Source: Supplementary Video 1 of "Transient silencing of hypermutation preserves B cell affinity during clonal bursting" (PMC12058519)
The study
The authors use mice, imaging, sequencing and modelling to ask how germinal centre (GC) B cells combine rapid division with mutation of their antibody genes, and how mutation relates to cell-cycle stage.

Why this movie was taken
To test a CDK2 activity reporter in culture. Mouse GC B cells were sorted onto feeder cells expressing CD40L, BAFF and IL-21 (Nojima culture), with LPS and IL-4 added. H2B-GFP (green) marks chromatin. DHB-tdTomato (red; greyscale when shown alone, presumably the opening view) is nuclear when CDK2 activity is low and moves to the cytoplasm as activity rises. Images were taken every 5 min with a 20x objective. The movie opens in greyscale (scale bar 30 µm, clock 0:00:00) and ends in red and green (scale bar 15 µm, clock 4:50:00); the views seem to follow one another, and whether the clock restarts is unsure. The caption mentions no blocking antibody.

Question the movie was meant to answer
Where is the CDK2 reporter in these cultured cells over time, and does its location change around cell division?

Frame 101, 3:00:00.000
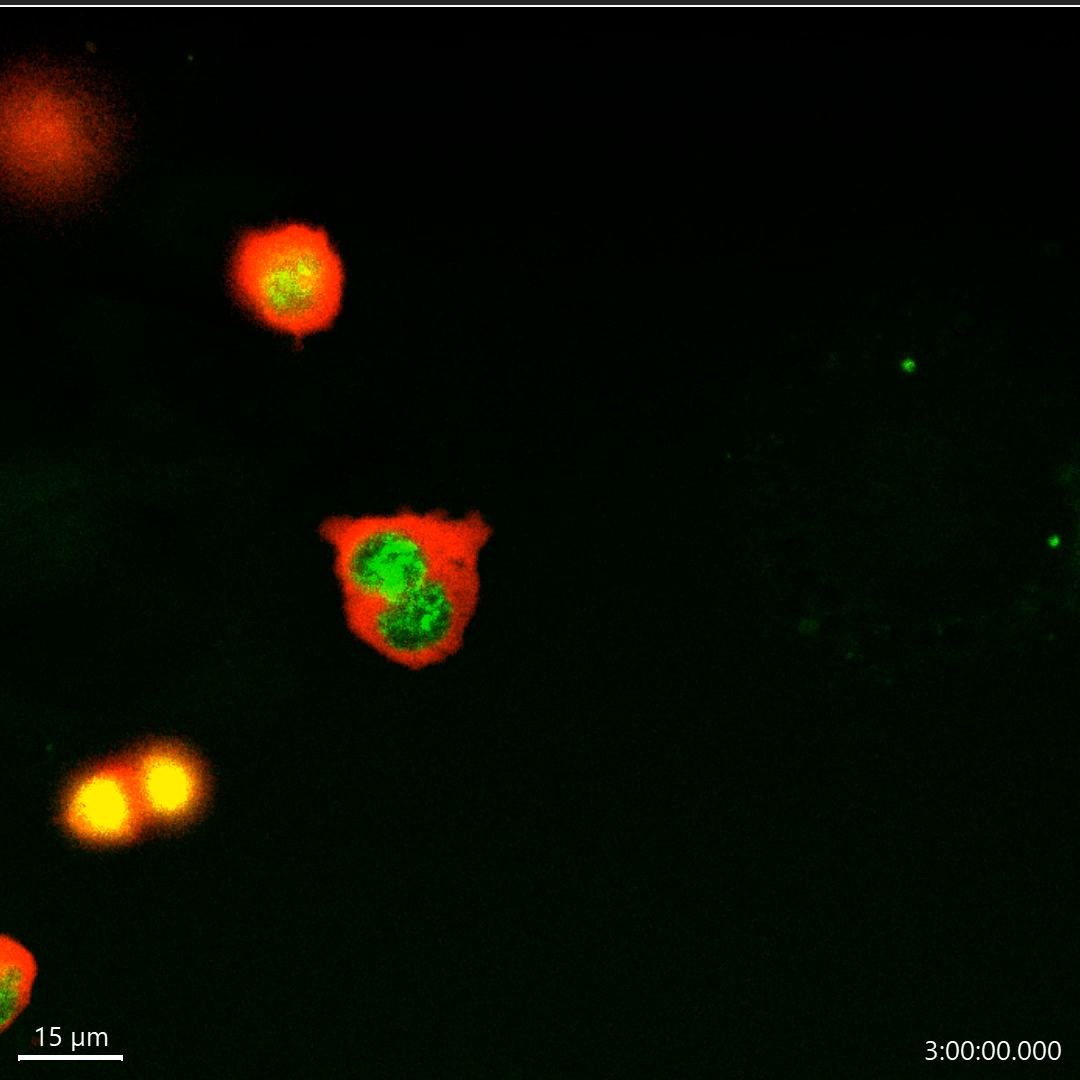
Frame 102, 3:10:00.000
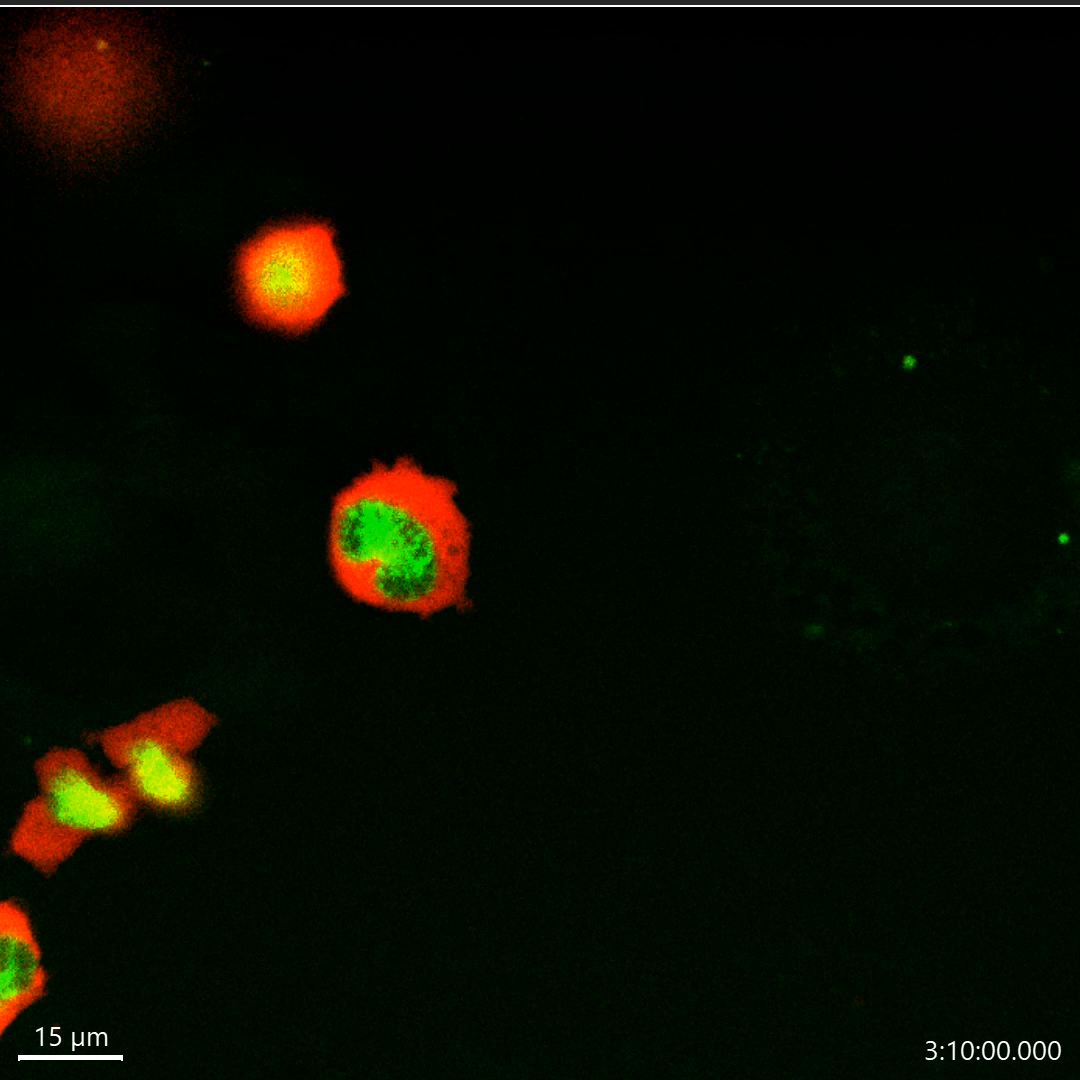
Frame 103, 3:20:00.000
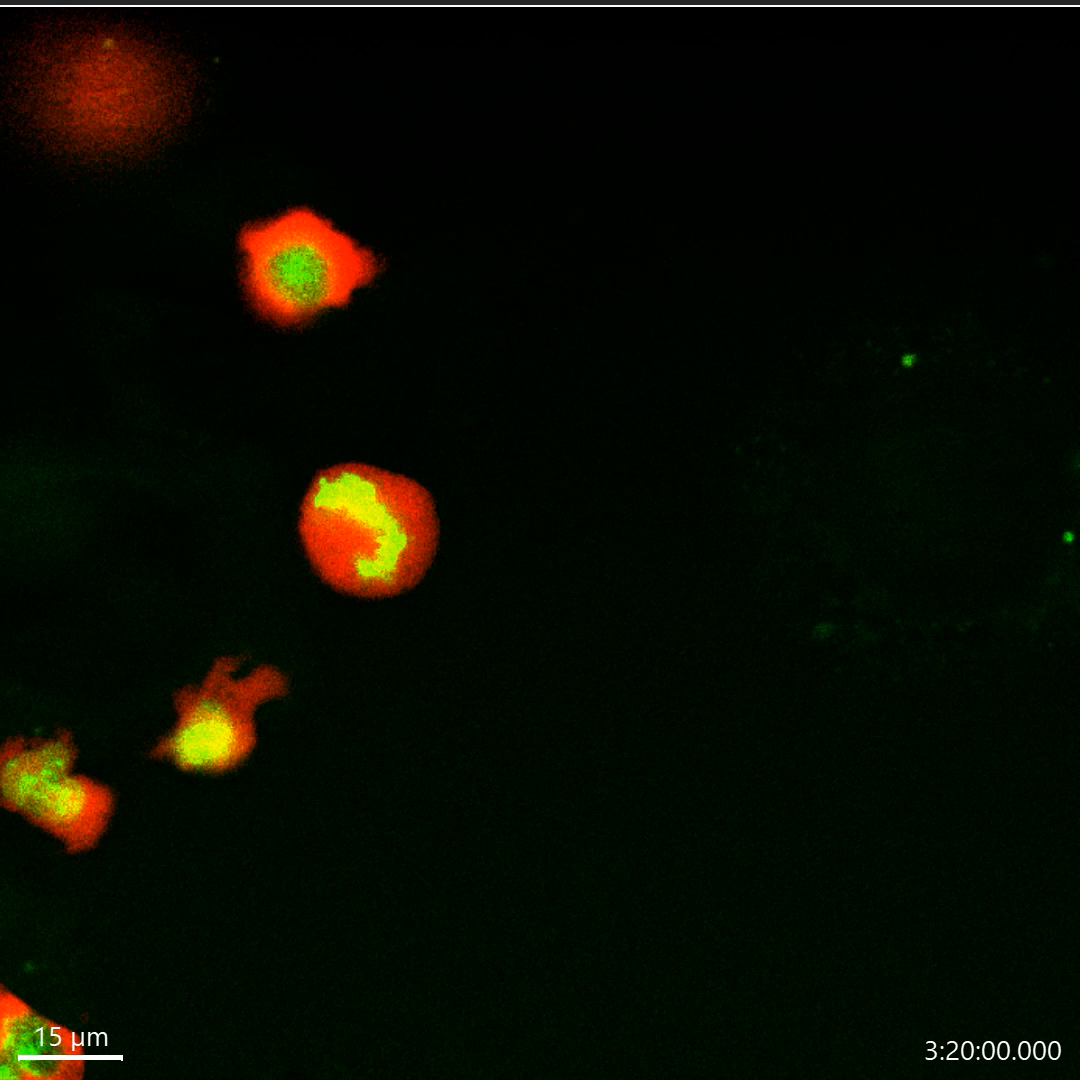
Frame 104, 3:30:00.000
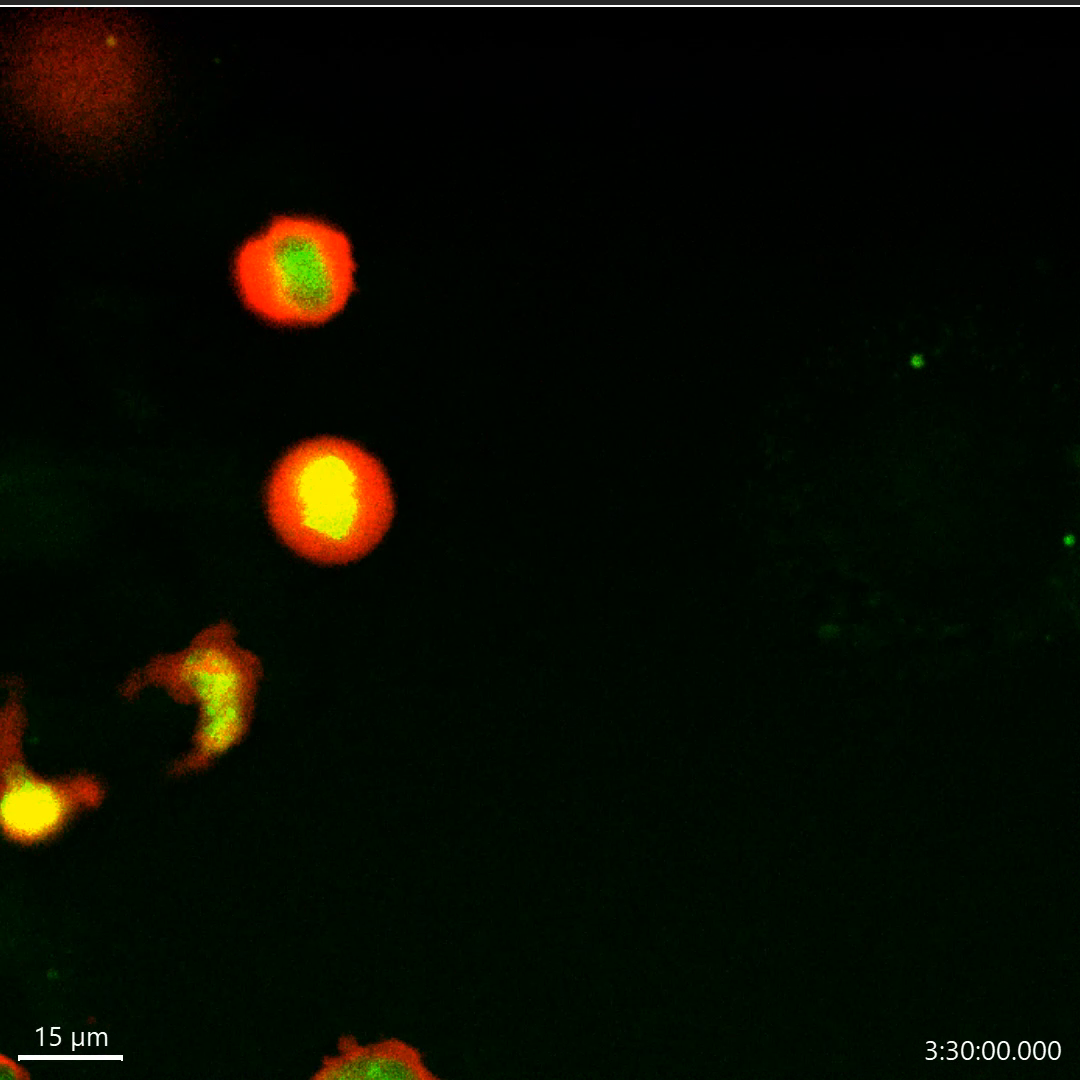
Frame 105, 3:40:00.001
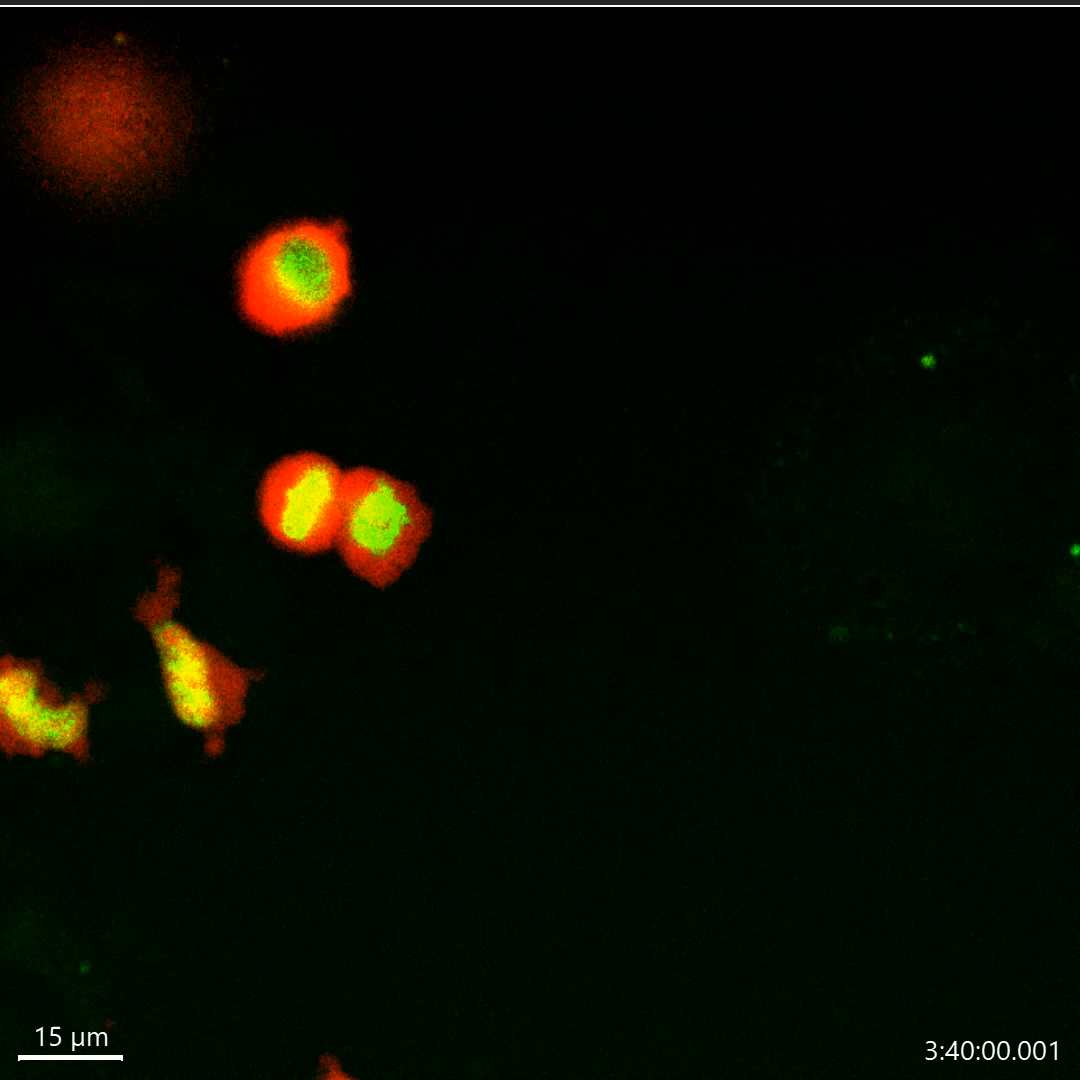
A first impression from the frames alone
Probable sister B cells leave the low-CDK2 state at very different times. Frames: both cells start with DHB-tdTomato over H2B-GFP. At 4:30-4:50 one nucleus falls to roughly 70%, 40% and then a third of its cytoplasm, while its partner still holds at least as much reporter over chromatin as in cytoplasm, almost two hours after the view opens. Established: CDK2 timing after mitosis depends on inherited p21, cyclin D, Myc and mitogen history. Inference: one GC B cell division can give daughters with different low-CDK2 durations. If mutation depends on time in that state, sisters would differ in mutation opportunity within one division. Their birth was not seen, and cell thickness affects the ratio.

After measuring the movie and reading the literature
Probable sister B cells restart CDK2 unevenly
In culture, two touching and probably just-divided mouse B cells stopped matching: about 75 to 90 minutes into the view one showed renewed activity of the cell-cycle enzyme CDK2, while the other had not about 30 to 45 minutes later, a kind of sister-to-sister difference already known in other dividing cells.

What cannot be said comes first. The birth of the reported pair was not seen, neither cause nor mutation was measured, and the one sister-versus-stranger test possible here leans against sisters being unusually different.

After mitosis CDK2 activity falls and must be rebuilt before DNA synthesis. Low activity leaves DHB-tdTomato over chromatin; rising activity moves it into the cytoplasm. The question was whether two probable sister germinal centre B cells do this at different times.

They do, in this one pair. The cells touch at 3:00 with compact nuclei of similar size and histone signal, and similar reporter location. The lower cell moves its reporter out, from a nuclear/cytoplasmic ratio of 1.59 at 4:00 to 0.46 at 5:00; the upper becomes more nuclear, 2.9-3.1 at 4:10-4:20, and is still 1.6 at 5:00. The lower cell crosses C/N 1.0 at 75-90 minutes after 3:00; the upper has not at 120, in six of six variants of the measurement. The lower cell is ahead in six of six frames from 4:10, by four to five times frame noise. Shape is not the reason: elongation matches at 4:10 and 4:30, and nuclear GFP differs 1.2-fold while nuclear DHB differs 1.8- to 2.8-fold.

One further pair was seen dividing at about 3:40. One daughter crosses about half an hour or more before the other, although the lag depends on threshold because both dip little. That makes two of two pairs. The other three movies cannot test it. At equal ages the two sister pairs differed by 0.31 and 0.35 log units, the four non-sister pairings by 0.35 to 1.01, so sisters look on the similar side, in a tiny sample.

"Leave the low-CDK2 state" is too strong. The authors saw no cultured cell enter that state. The upper cell's displayed ratio touches their 0.53 threshold, but display contrast exaggerates ratios, and it is rising by 5:00. I infer slow recovery.

The paper half-contains this: Fig. 3e is the field, Fig. 3g plots each daughter's time below 1.0 (about 0.6-3 h, covering both cells), and Extended Data Fig. 6a shows sister cycles differing by up to about two hours. It does not pair sisters by reporter; Extended Data Fig. 7 shows sorting only. Elsewhere sisters diverging after mitosis are described in fibroblasts and cancer cells, in p21-tracked cells and, as division times, in lymphocytes.

So this is a small new case of a known kind; unequal mutation opportunity is untested.

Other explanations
1. Not sisters, or different birth times (15-20%). For: birth precedes frame 101. Against: touching, similar-sized nuclei with matching GFP (integrated 485 and 567) and similar DHB at 3:00-3:10. Then it is only the cell-to-cell variation of Fig. 3f,g.
2. Thickness, focus or mask artefact as the whole cause (5-10%); it surely affects the size. For: single plane, thin processes, clipping, edge. Against: three cytoplasm definitions agree in 6 of 6 frames; elongation matched; small GFP difference. A 3D or volume-marker test cannot be run on this file.
3. Upper cell truly enters the CDK2-low state, contrary to the text (about 10%). For: displayed band C/N 0.47-0.56 in 4 of 4 frames from 4:10 to 4:40, at or near the paper's 0.53 threshold. Against: display exaggerates ratios (pre-mitotic cell reads 2.2, Fig. 3f pre-mitotic traces about 1.1-1.45); it rises to 0.80 by 5:00; assumed offset correction gives about 0.5-0.8.
4. Identity swap (under 5%): tracks stay separate by eye, with 10-min gaps.

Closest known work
PMC8703172 (passages opened), nearest: daughters of one mitosis make asynchronous G0/G1 decisions with variable lag, 20-40% of 3T3 cells entering G0; also prostate cancer cells. Same phenomenon; p27K- reporter, not DHB, not B cells.
PMC5364389 (passages opened): sister p21 levels R=0.81, sister G1 lengths R=0.53; in 9 of 64 mitoses one daughter arrests and the other cycles. Same kind, with a mechanism; not B cells.
PMC2880079 (passages opened): B-lymphocyte (cell type as I know that dataset) sibling division times correlate, r=0.71, falling to 0.23 for slow pairs. Whole division times, no CDK2.
PMC6139340 (passages opened): B-cell siblings share fate in 68-78%. Fates, not CDK2.
PMC12058519 (source, opened): same cells and reporter, unpaired durations.
PMC7880687 (abstract only): stochastic CDK-sensor behaviour in a worm lineage.
What is left as new: a DHB lag paired between daughters of cultured GC B cells, in 2 pairs, one of them only probable. Nothing found in print pairs them.

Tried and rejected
Sister versus non-sister test: went against strong divergence; sisters were as close as or closer than all but one of the non-sister pairings (L-cB: 0.35 band, 0.49 ring, 0.57 wide). The window of 40-80 min falls mostly before the reported pair diverges, so it is weak either way.
The visible-birth lag depends on method: at threshold 0.9 three of the six variants show no lag because both daughters hardly dip; at 1.0 it is about 32-62 min, at 1.1 28-40 min.
The 18 h greyscale view as replication: no chromatin channel, 11-min steps, and many daughters stay rounded and saturated (frames 34-44). One pair born at 80-81 shows a dark nucleus at about frame 88 in one daughter and 91 in the other, by eye only, not counted.
Supplementary Videos 2-4: untestable. Cytoplasmic green as volume marker: bleed-through not excluded. Frames 101, 104 and 109 not relied on for the lower cell, though 109 is included in the averages.
Not runnable here: 3D ratio, many divisions from anaphase, p21/Myc/pRb stain, AID or mutation readout.

